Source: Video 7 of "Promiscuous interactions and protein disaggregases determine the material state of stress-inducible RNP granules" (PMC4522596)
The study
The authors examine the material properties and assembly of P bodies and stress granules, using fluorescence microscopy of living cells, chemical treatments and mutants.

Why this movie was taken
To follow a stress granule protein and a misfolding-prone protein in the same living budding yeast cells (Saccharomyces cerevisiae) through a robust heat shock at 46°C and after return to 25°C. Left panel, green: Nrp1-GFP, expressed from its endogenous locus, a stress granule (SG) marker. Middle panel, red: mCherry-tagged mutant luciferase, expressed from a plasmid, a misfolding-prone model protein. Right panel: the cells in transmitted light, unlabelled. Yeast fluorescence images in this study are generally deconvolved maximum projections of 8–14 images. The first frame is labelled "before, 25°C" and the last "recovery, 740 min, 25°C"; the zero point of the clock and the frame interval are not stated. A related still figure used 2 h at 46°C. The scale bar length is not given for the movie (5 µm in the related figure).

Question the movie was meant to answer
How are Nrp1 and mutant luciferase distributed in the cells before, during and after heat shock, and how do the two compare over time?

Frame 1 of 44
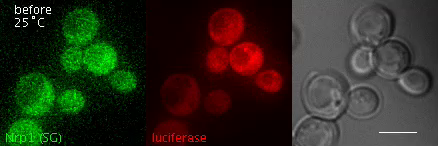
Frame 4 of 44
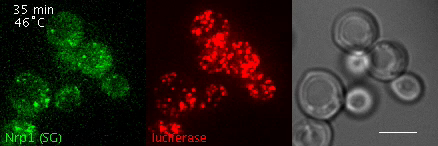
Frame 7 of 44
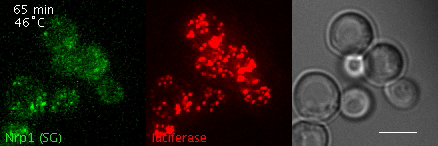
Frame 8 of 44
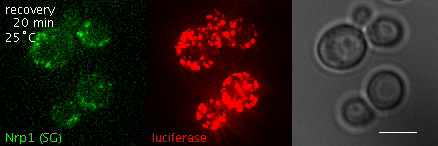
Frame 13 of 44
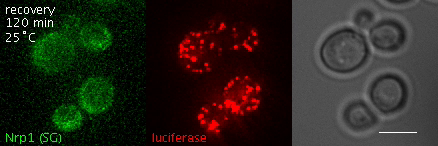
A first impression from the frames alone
Cells with the most misfolded luciferase tend to form weaker Nrp1 granules. During heat the large lower cell and the cell cut off by the field edge have less luciferase but the strongest Nrp1 granules, while the luciferase-rich upper cells have weaker ones. In other cells at 20-40 min recovery, the luciferase-dense larger lower cell has faint granules and the upper neighbour, with fewer aggregates, has bright ones. The trend may be inverse rather than merely uncoupled. Two guesses: a larger luciferase load before heat may already have induced chaperones that limit stress granules, or Nrp1 may be spread thinly over many sites. The largest cell, with many aggregates and clear granules, is a partial exception, and cell numbers are small.

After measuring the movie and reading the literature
No firm inverse link between luciferase and granules
In this movie one of seven heat-shocked yeast cells with little misfolded luciferase stands out with clear Nrp1 granules, but whether luciferase and granules are inversely related depends on how granules are scored and on which cells are kept, and a sister movie does not settle it.

The tests that would decide the claim, many cells matched for size, focus and total Nrp1, a stable luciferase control and a chaperone reporter, cannot be run on this movie. What follows is a count of seven heat cells and four recovery cells.

A visible contrast exists. During heat the large lower cell has about one third to one half of the luciferase of the upper cells (46 versus 94-131) and the largest share of Nrp1 in bright granules (0.17 versus 0.01-0.09). At 20 min recovery the upper neighbour has brighter granules than the luciferase-dense larger lower cell.

As a trend it is not established. Only two of seven cells are luciferase-poor during heat. The large one exceeds all five luciferase-rich cells; its neighbour exceeds four of five. That is nine of ten pairs in the inverse direction, which speaks for the reader, as does the negative normalised index (-0.79, p 0.05 with heat luciferase; -0.89, p 0.03 with pre-heat luciferase if the edge cell is dropped). Against it, absolute granule brightness and spot contrast show no inverse relation (+0.29, +0.11). The edge cell, called luciferase-poor, carries the most luciferase in its visible part during heat and has the brightest spots, though a low normalised index. The index also follows cell size, and is already negative before heat when there are no granules. Without the large cell it stays negative but is not significant.

In recovery the larger lower cell contains less Nrp1 signal (36 versus 55). Divided by that, the difference shrinks to 2.67 versus 2.85, but keeps its direction in three of three frames. The other luciferase-rich cell has the highest value at 20 min, then drops below the upper neighbour.

Zero of two comparable movies settle it. With Ubc9ts the sign depends on the measure, and none of six-cell tests is significant. Under glucose starvation the luciferase-poor cell, one of three, alone has discrete spots by eye, yet my index does not rank it highest; the index can therefore miss a few compact spots.

The source paper reports co-deposition of Nrp1 and luciferase and its loss on preconditioning. A clear rise in local overlap was seen here in two of seven cells. Preconditioned cells still form granules, so the chaperone guess has only indirect support. The nearest paper opened reports aggregates slowing granule disassembly through Hsp104 competition, a different effect.

Seen: one strongly granular, luciferase-poor cell and one recovery contrast. Untested: the cause. Small-sample variation in size, Nrp1 level, overlap and plasmid expression is the most likely explanation (about 70%, inferred); a weak real inverse effect remains possible (about 15%).

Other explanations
1. Nrp1 spread over many luciferase sites (about 13%). For: co-deposition at 46°C; low normalised index in B, C, D, G. Against: G has the brightest absolute spots; N is high at 20 min. Site number per cell was not counted; movie is small and projected.
2. Luciferase load pre-induces chaperones that limit granules (about 7%). For: misfolding titrates Hsp70 and activates Hsf1 (abstract); preconditioning separates granules from misfolded protein. Against: preconditioned cells still form Pab1/Pub1 assemblies, so weaker granules were not shown; Video 8 null. No chaperone readout: untested.
3. Imaging artefact alone (about 10%): overlap of the upper cells (B out of focus in transmitted light), projection and deconvolution. For: the index is already negative in frame 1. Against: E's granules are visible and rise over time. Red-to-green bleed-through would give a positive relation.

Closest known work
Nearest opened: PMC12642510 (passages; 2025 preprint): in yeast, TDP-43 aggregates or prions slow stress granule DISASSEMBLY by competing for Hsp104. Same: aggregates and granules in one cell after heat. Differs: persistence, not weaker formation; Pab1, not Nrp1/luciferase. What would be left as new is only a dose-dependent weakening of Nrp1 granules, not established here.
PMC4522596 (source, passages opened): co-deposition and preconditioning, no inverse dose relation found.
PMC5470046 (passages opened): misfolded SOD1 alters human stress granules; chaperones counter it.
PMC7568574 (passages opened): Q-bodies and stress granules as separate compartments in starved yeast.
PMC6813348 (passages opened): luciferase-DM, sequestrases, Hsp70/Hsf1; no granule dose relation in passages read.
PMC6779467 (abstract opening only): misfolding titrates Hsp70 and activates Hsf1.

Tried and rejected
Absolute brightness and spot contrast: no inverse trend. Dropping E: negative but not significant. Dropping G: pre-heat relation strengthens (-0.89, p 0.03), but so does the frame 1 null (-0.77). Video 8: index -0.43/-0.26 vs pre-heat Ubc9ts, +0.26/+0.26 vs heat Ubc9ts; contrast +0.60/+0.14 vs heat Ubc9ts. Its smallest cell, with the least pre-heat Ubc9ts, has the top index at frame 7; the cell with most Ubc9ts is second. Video 10: index 1.96 (poor) vs 2.05 and 1.54 (rich). First frame 1 alignment was poor and replaced. Not done: spot counts, measured size control in Video 11, measurement of Video 9.

